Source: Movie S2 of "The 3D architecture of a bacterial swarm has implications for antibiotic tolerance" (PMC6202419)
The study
The authors track single bacteria inside the dense, multilayered part of a Serratia marcescens swarm on 0.5% agar, to learn how cells use the height of the colony between the agar below and the air above.

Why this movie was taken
It is a typical example of the raw tracking data. Wild-type cells on standard swarm agar with no additions; GFP-expressing cells are mixed about 1:1000 with unlabelled cells, which fill the rest of the field but are not visible. The view is from the top, about 100–400 µm behind the advancing edge, where the colony is about 40 µm high. Imaging is deliberately off-focus epifluorescence (greyscale): cells at the agar surface are in focus, and cells higher up appear as diffraction rings; the larger the ring, the higher the cell. Single panel between black side bars; field 100 × 100 µm, real-time playback, recorded at about 33 frames/s. No clock or scale bar is visible.

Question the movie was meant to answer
At what heights are the labelled cells found, and how do they move sideways and up or down over time?

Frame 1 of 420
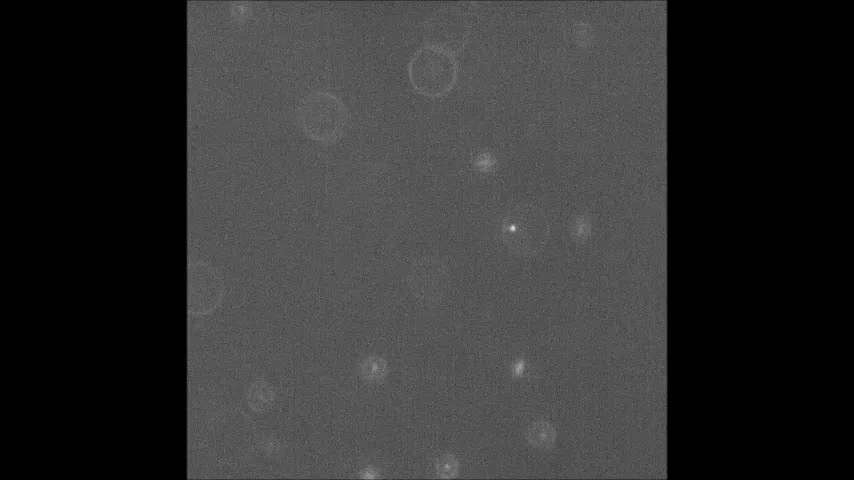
This swarm is a dense fluid layer of motile *Serratia marcescens*, bounded by agar below and air above. Swarming cells are known to be rods driven by rotating bundles of flagella, which push on the surrounding liquid and stir their neighbours; surfactant helps the film spread. At about 40 µm, the layer is many cell widths deep, so a bacterium could in principle swim up and down as well as sideways. The experiment asks whether cells use that height freely or keep to certain levels.

The sparse GFP-expressing cells already occupy several heights. About nineteen are detectable, so at 1:1000 they probably stand for nearly twenty thousand unlabelled cells around them. One cell is a sharp point, placing it at or very near the agar, and compact blurs or small rings mark cells somewhat higher. About seven broad rings, roughly 10 µm across, mark cells far above the agar. Several of these broad rings are similar in size, so their cells may share a level, perhaps near the air surface, but one frame cannot establish a preferred layer. The sharp point and a faint broad ring overlap, showing two cells at nearly the same lateral position but different heights. Movement cannot yet be judged.

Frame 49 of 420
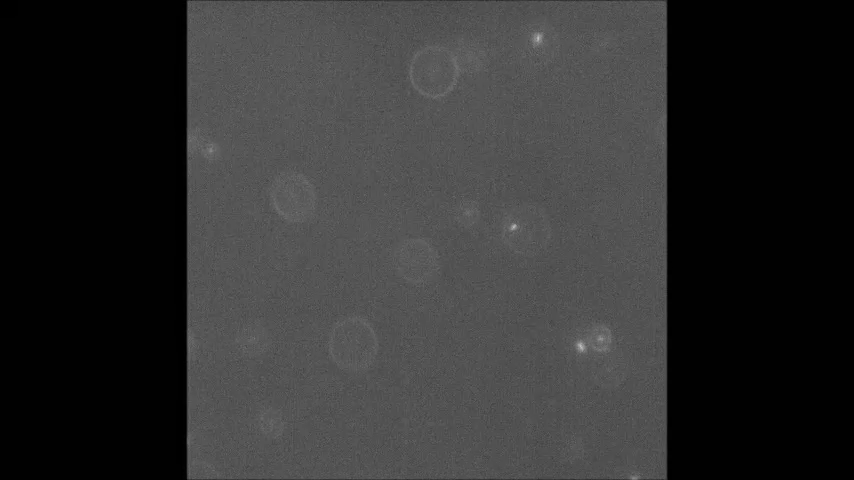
Individual swarmers move between levels as well as sideways, and some reverse vertical direction within about 1.5 s. One cell that began high sinks over roughly 0.7 s, its broad ring shrinking to a small blur, then climbs again as the ring reopens, covering some 30–40 µm/s sideways along part of its path. A second cell passes beside the fixed point at the agar, dips, then rises. Both probably combine their own flagellar swimming with transport by neighbours' flows, which this view cannot separate.

Not every cell makes such excursions. One low cell travels sideways while remaining near the agar, its elongated image changing orientation as it goes. Another rises early into a broad ring, then stays high and slows, consistent with an upper boundary holding it.

The point at the agar, its overlapping faint ring and one bright broad ring barely move, so those cells are probably stuck or inactive.

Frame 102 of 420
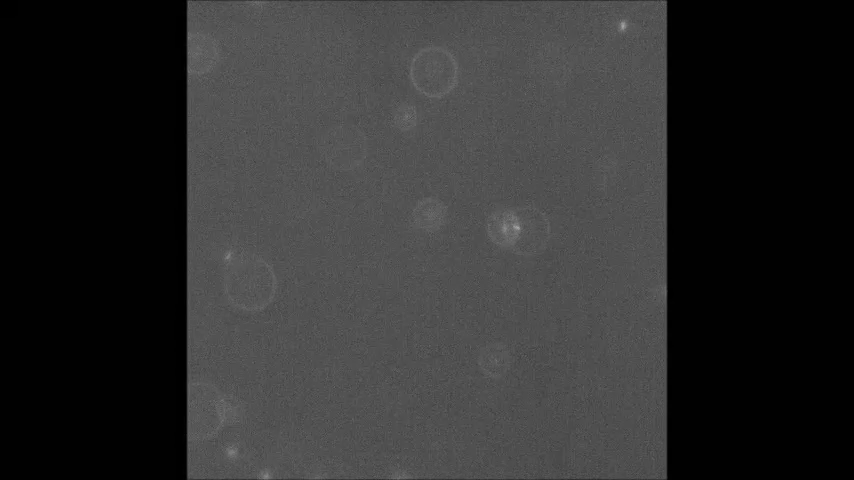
A passing neighbour appears to knock over the cell anchored at the agar. One swarmer sweeps along a curved path at about 40 µm/s, low in the layer, and passes directly over the anchored cell about 2.7 s into the movie. Within a few frames the anchored cell changes from a bright round point to a dimmer short streak, which it keeps to the end of this interval. It was probably a rod standing nearly upright on one attached end, now tipped closer to flat by contact or by the neighbour's flow. The passing cell then climbs and slows as its image opens into a ring. Another cell that started beside it pauses at mid-height, turns back sideways and descends to near the agar, so one uniform current did not carry both.

The upper region holds cells for different times. The early climber, high for most of the movie so far, crosses some 25 µm at up to about 40 µm/s without descending far, then nearly stops for the last half second with its ring slightly wider. Another lingers high for about a second, then moves off and sinks as its ring contracts. Hydrodynamic trapping or surface tension near the air interface could explain the holding, and neighbours' flows or a turn could free a cell.

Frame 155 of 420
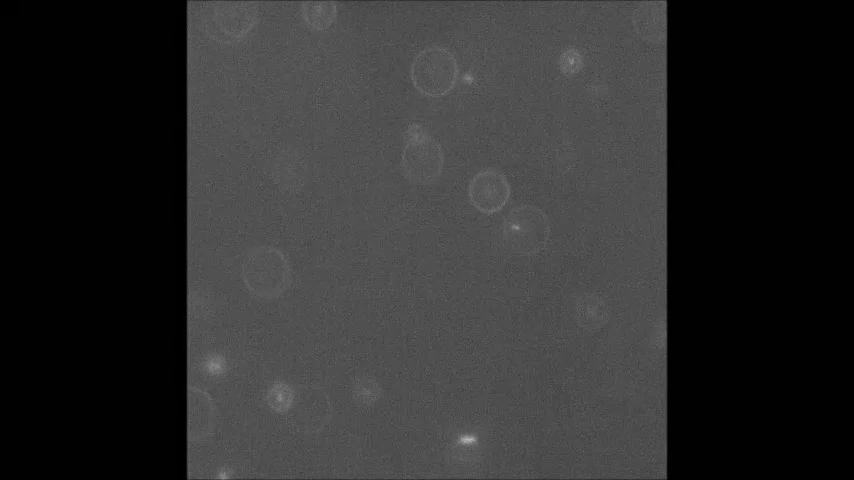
Swarm cells that climb tend to slow and stay high for a second or more. Two neighbours near the anchored cell start mid-height; one rises steadily, while the other dips toward the agar before climbing within about 0.3 s. Their rings then hold a similar broad size for roughly a second with little sideways motion, until one contracts somewhat, so it has dropped a little. A third high cell barely drifts for most of the interval. This strengthens the case for an upper holding zone, perhaps the air interface. Such a surface need not be immobile: particles on top of *E. coli* swarms stay put, but on surfactant-producing *Serratia* swarms they wander superdiffusively [PMC4613199]. Cells may therefore be held in height more firmly than in sideways position.

Motion below is decoupled from this zone. A low cell runs beneath the edge of that third cell at about 30–50 µm/s, leaving it almost undisturbed.

Agar contact can last. One cell descends, sharpens into a rod-like streak and stays near the agar for about half a second, reorienting and at times slowing to a few µm/s. Surface drag or crowding may hold it.

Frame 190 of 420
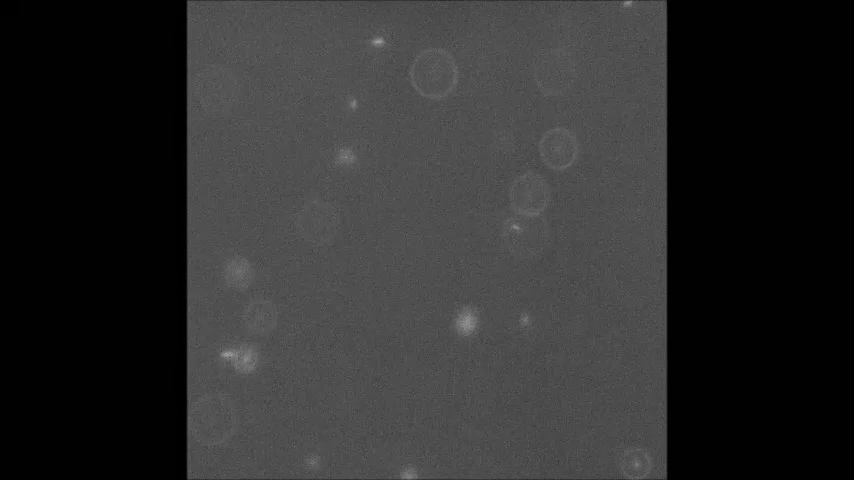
The swarm keeps exchanging cells between its upper region and the agar in both directions. Of the two neighbours held high earlier, one sinks, its broad ring collapsing to a near-focus spot within about 0.9 s. The other stays fairly high but drifts at roughly 13 µm/s, its ring a little narrower than before and then steady. The upper zone therefore probably slows cells and limits climbing without immobilising them. Another cell climbs until its ring is broad, slowing sideways as it does so.

Agar contact also ends: the streak-like cell lifts off, hesitates low in the layer, then speeds away at some 50–75 µm/s, faster than most, so a neighbours' current may be adding to its own swimming.

Flow is probably patchy. Two lower cells converge and stay within several micrometres for about 0.7 s, perhaps in a shared eddy. Meanwhile, a sinking cell passes the motionless high cell and turns back, without dislodging it.

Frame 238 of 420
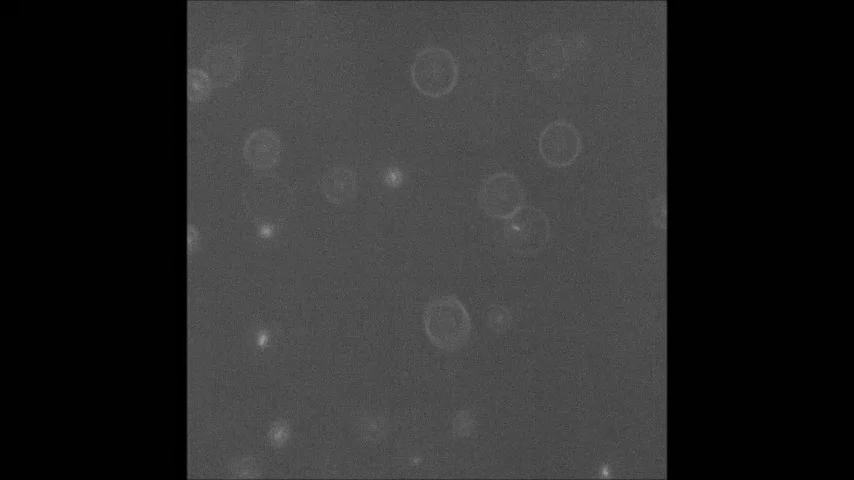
Cells that climb stop at a shared ceiling, strengthening the case for an upper boundary, probably the air interface. One cell rises from mid-height for about 0.7 s until its ring nearly matches that of the motionless high cell. It then holds that size for another 0.7 s, drifting sideways at no more than about 13 µm/s. Another high cell climbs slightly and then holds still, while the one beside the anchored cell slows from about 20 µm/s to a few µm/s.

Retention at the top remains reversible: a different cell stays high for about 0.7 s, then its ring contracts steadily as it sinks.

The agar also retains cells without immobilising them. One streak-like cell stays low throughout, turning and alternating near-stops with 20–25 µm/s runs, so surface drag alone does not explain slowing there. Another lingers low for at least half a second, then leaves at about 40 µm/s and rises a little.

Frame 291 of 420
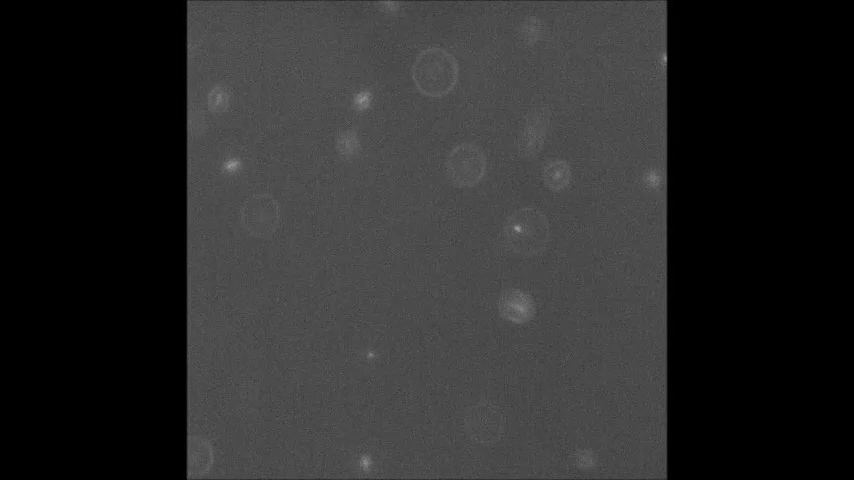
The upper boundary holds swarm cells for very different times, and those leaving it speed up sideways as they sink. One mid-height cell climbs at about 27 µm/s; once its ring is broad it almost stops, then after about half a second it moves off at some 20 µm/s with its ring shrinking. Another stays high for about a second, drifting slowly for much of it, before sinking at 30–40 µm/s sideways. A third, held high in the previous interval, sinks gradually over more than a second. By contrast, the drifting cell near the anchored one is still high at the end, after about 5.6 s there.

Escape probably follows a turn away from the interface or a downward eddy from neighbours. The two long-stationary high cells look attached or inactive rather than typical of that level.

The anchored cell abruptly swings to a new orientation within about 0.06 s, its bright image shifting some 1.5 µm, then shortens back toward a point over half a second. No labelled cell comes low beside it, so unlabelled neighbours or its own flagella probably turn it about its attached end.

Lower down, two neighbours travel the same way, then part in height. Another cell stays low for about a second, mostly at 10–20 µm/s, so the agar slows cells without stopping them.

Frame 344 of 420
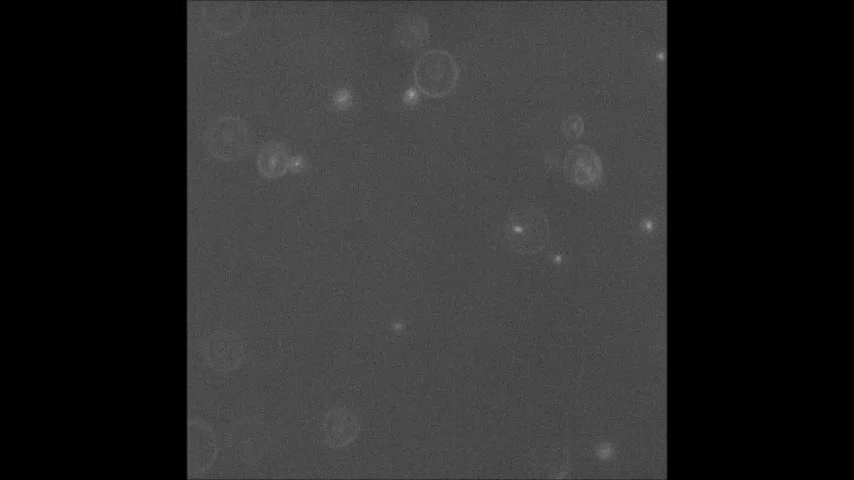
Swarm cells keep settling under a common ceiling. One climbs over about 1.2 s, drifting sideways at mostly 5–15 µm/s, until its ring roughly matches that of the motionless high cell; another rises to a similar size. The ceiling probably reflects the air interface. A further high cell shifts only a few micrometres in 1.6 s. Release still occurs: the long-held cell near the anchored one finally sinks early in the interval, after almost 6 s high, and another drops almost into focus within about 0.5 s.

Near the agar, behaviour varies. One cell descends beside the anchored cell and stays in a patch several micrometres wide for about a second. Another low cell turns back repeatedly, ending about 8 µm from its start. Yet a fast cell dips, rises, then comes into focus as a streak while still moving at about 50 µm/s, so the agar does not always slow cells.

Two adjacent cells drop and rise together within about 0.7 s, suggesting a shared vertical eddy.

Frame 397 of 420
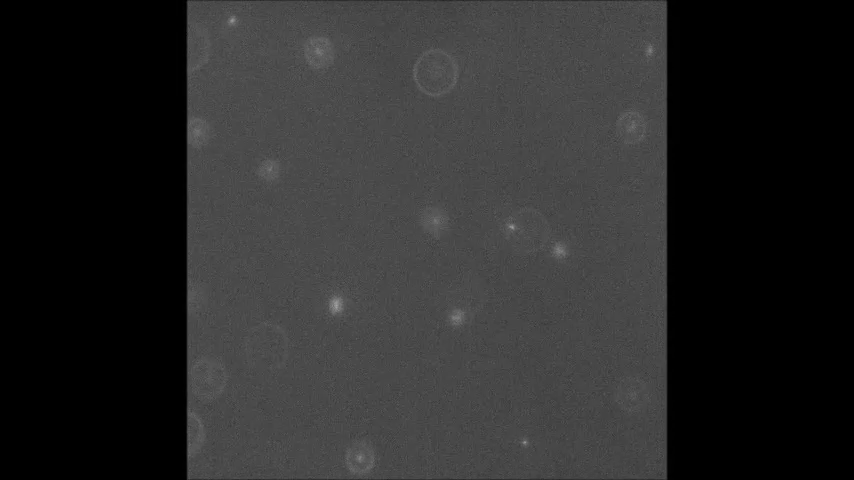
The swarm keeps carrying cells through its depth, with slow stays near both boundaries. A dim cell beginning almost in focus moves sideways at about 30 µm/s while rising, then slows to roughly 3–10 µm/s as its image opens into a broad ring over about 1.3 s. Another high cell keeps its broad ring for the last 1.3 s, drifting at about 10–15 µm/s. The probable air-interface ceiling therefore slows cells without fixing them in place.

Downward trips are equally quick. One mid-to-high cell comes nearly into focus within 0.8 s and stays low, still travelling at 15–30 µm/s. Another settles near the agar, creeps at a few µm/s for about 0.7 s, then speeds up, so cells leave the surface's hold at different rates.

Neighbour flows are probably short-lived: two high cells approach to within several micrometres, then one sinks while the other stays up and turns back. A cell crosses directly over the anchored cell without freeing it, consistent with firm attachment.

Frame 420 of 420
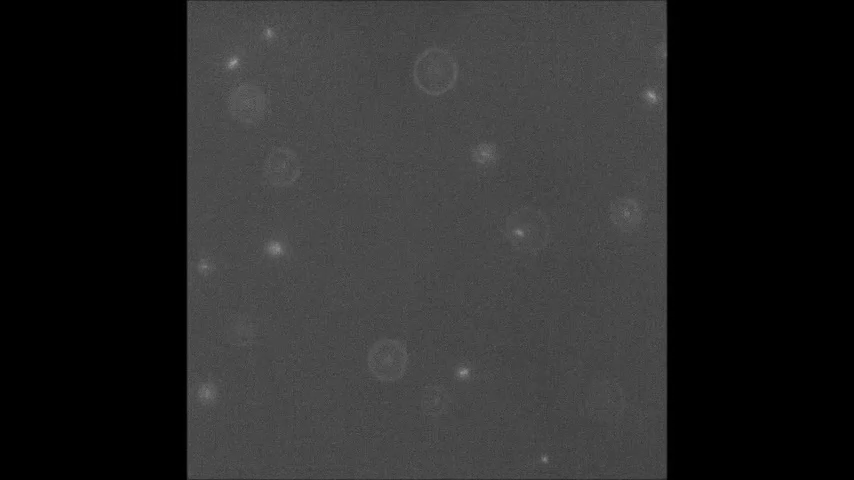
The swarm continues to exchange cells through its depth to the last frame. One high cell follows a curved path from a broad ring down to a near-focus streak in about 0.6 s. A low cell opens into a ring nearly as broad as the motionless high cell's over 0.7 s. Another climbs almost vertically, drifting only a few micrometres sideways, either by swimming steeply or in an upward eddy.

Agar visits can be fleeting: two cells near the anchored one sharpen into streaks, then lift off within about 0.1–0.2 s. A sinking cell passes within a few micrometres of a low neighbour and climbs again while that neighbour stays low, so vertical flow is not shared even at that range.

Slowing high up is not a rule: one climber reaches about 40 µm/s while still rising, perhaps because it has not met the ceiling. Overall, cells use the full height and linger near both boundaries, but ring sizes alone leave the ceiling's identity and exact heights uncertain.

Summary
A *Serratia* swarm is a crowded fluid of flagellated rods, between agar and air. Each cell's track probably combines its own swimming with transport by neighbours' short-lived flows. Over about 12.7 s, the labelled cells kept exchanging height. At the start they already occupied low, middle and high levels. By 1.5 s one had sunk from high up and climbed again. At about 2.7 s a low cell passed over the one anchored at the agar, which changed from a point to a streak. From about 3 to 6 s, several climbers slowed high in the layer, then some sank, while others lingered near the agar and left, one at 50–75 µm/s. Climbers repeatedly ended with similarly broad rings, suggesting a ceiling; stays there lasted from about half a second to more than 5 s. Low cells sometimes slowed and turned, but others passed quickly. Exchange continued to the end. The anchored cell and two motionless broad-ring cells kept their places, while neighbours moved past.

Two slow trends need caution. Both motionless rings narrowed together by about a tenth, as focus drift or slight thinning of the layer would do. Fewer tracked cells were high after about 9 s, but the sample is small and fading may hide faint rings.

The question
Partly answered. Labelled cells occur from the agar to a high level, including mid-heights (frames 1, 102, 238, 420). Most move sideways, commonly at 10–50 µm/s, and many rise or sink through much of the visible range within about 0.5–1.3 s (frames 1–49, 155–190, 397–420). Sideways speed depends on height: the median is about 18 µm/s near focus, about 25 µm/s with small to medium rings, and about 12 µm/s or less with broad rings. Cells that slow high up mostly have rings within about 10–15% of the motionless cells', so the ceiling is a zone rather than an exact level. One cell stayed there for about 5.7 s (frames 104–292) and another for about 5 s (frames 7–182). Ring sizes were not calibrated, so heights in micrometres and time spent at each level cannot be given. In frame 102 some rings are slightly wider than the motionless cell's, so that cell does not mark the absolute top. The ceiling may be the air interface or lie below it.

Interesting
1. Two broad-ring cells stay almost fixed while others at similar apparent heights drift. They could be inactive cells stuck at the air surface; the movie's caption places the one beside the anchored cell at the top of the colony. A wholly immobile surface film is unlikely, because neighbours at that height move and particles on *Serratia* swarms wander [PMC4613199]. Immobility is clear; location is less so, since cells below focus, within the agar, might also give rings. Refocusing would settle this, and viability dye or a surfactant-deficient mutant would test the cause.

2. The anchored cell is a point until a low neighbour passes over it, then a streak that holds one direction for about 5 s, swings abruptly at about 7.8 s and shortens again. It may be a rod attached at one end, tipped and turned by neighbours' contact or flow. Attachment is likely; one such coincidence does not prove the cause. In-focus, high-speed imaging with labelled flagella, and mutants lacking adhesins or flagellar rotation, could test it.

3. Neighbours sometimes rise and fall together, yet others separate vertically within several micrometres. Vertical eddies may be small and brief. Confidence is low, because few pairs were seen and chance is possible. Tracking many pairs with passive beads, and comparing labelled non-motile cells, would separate flow from swimming.

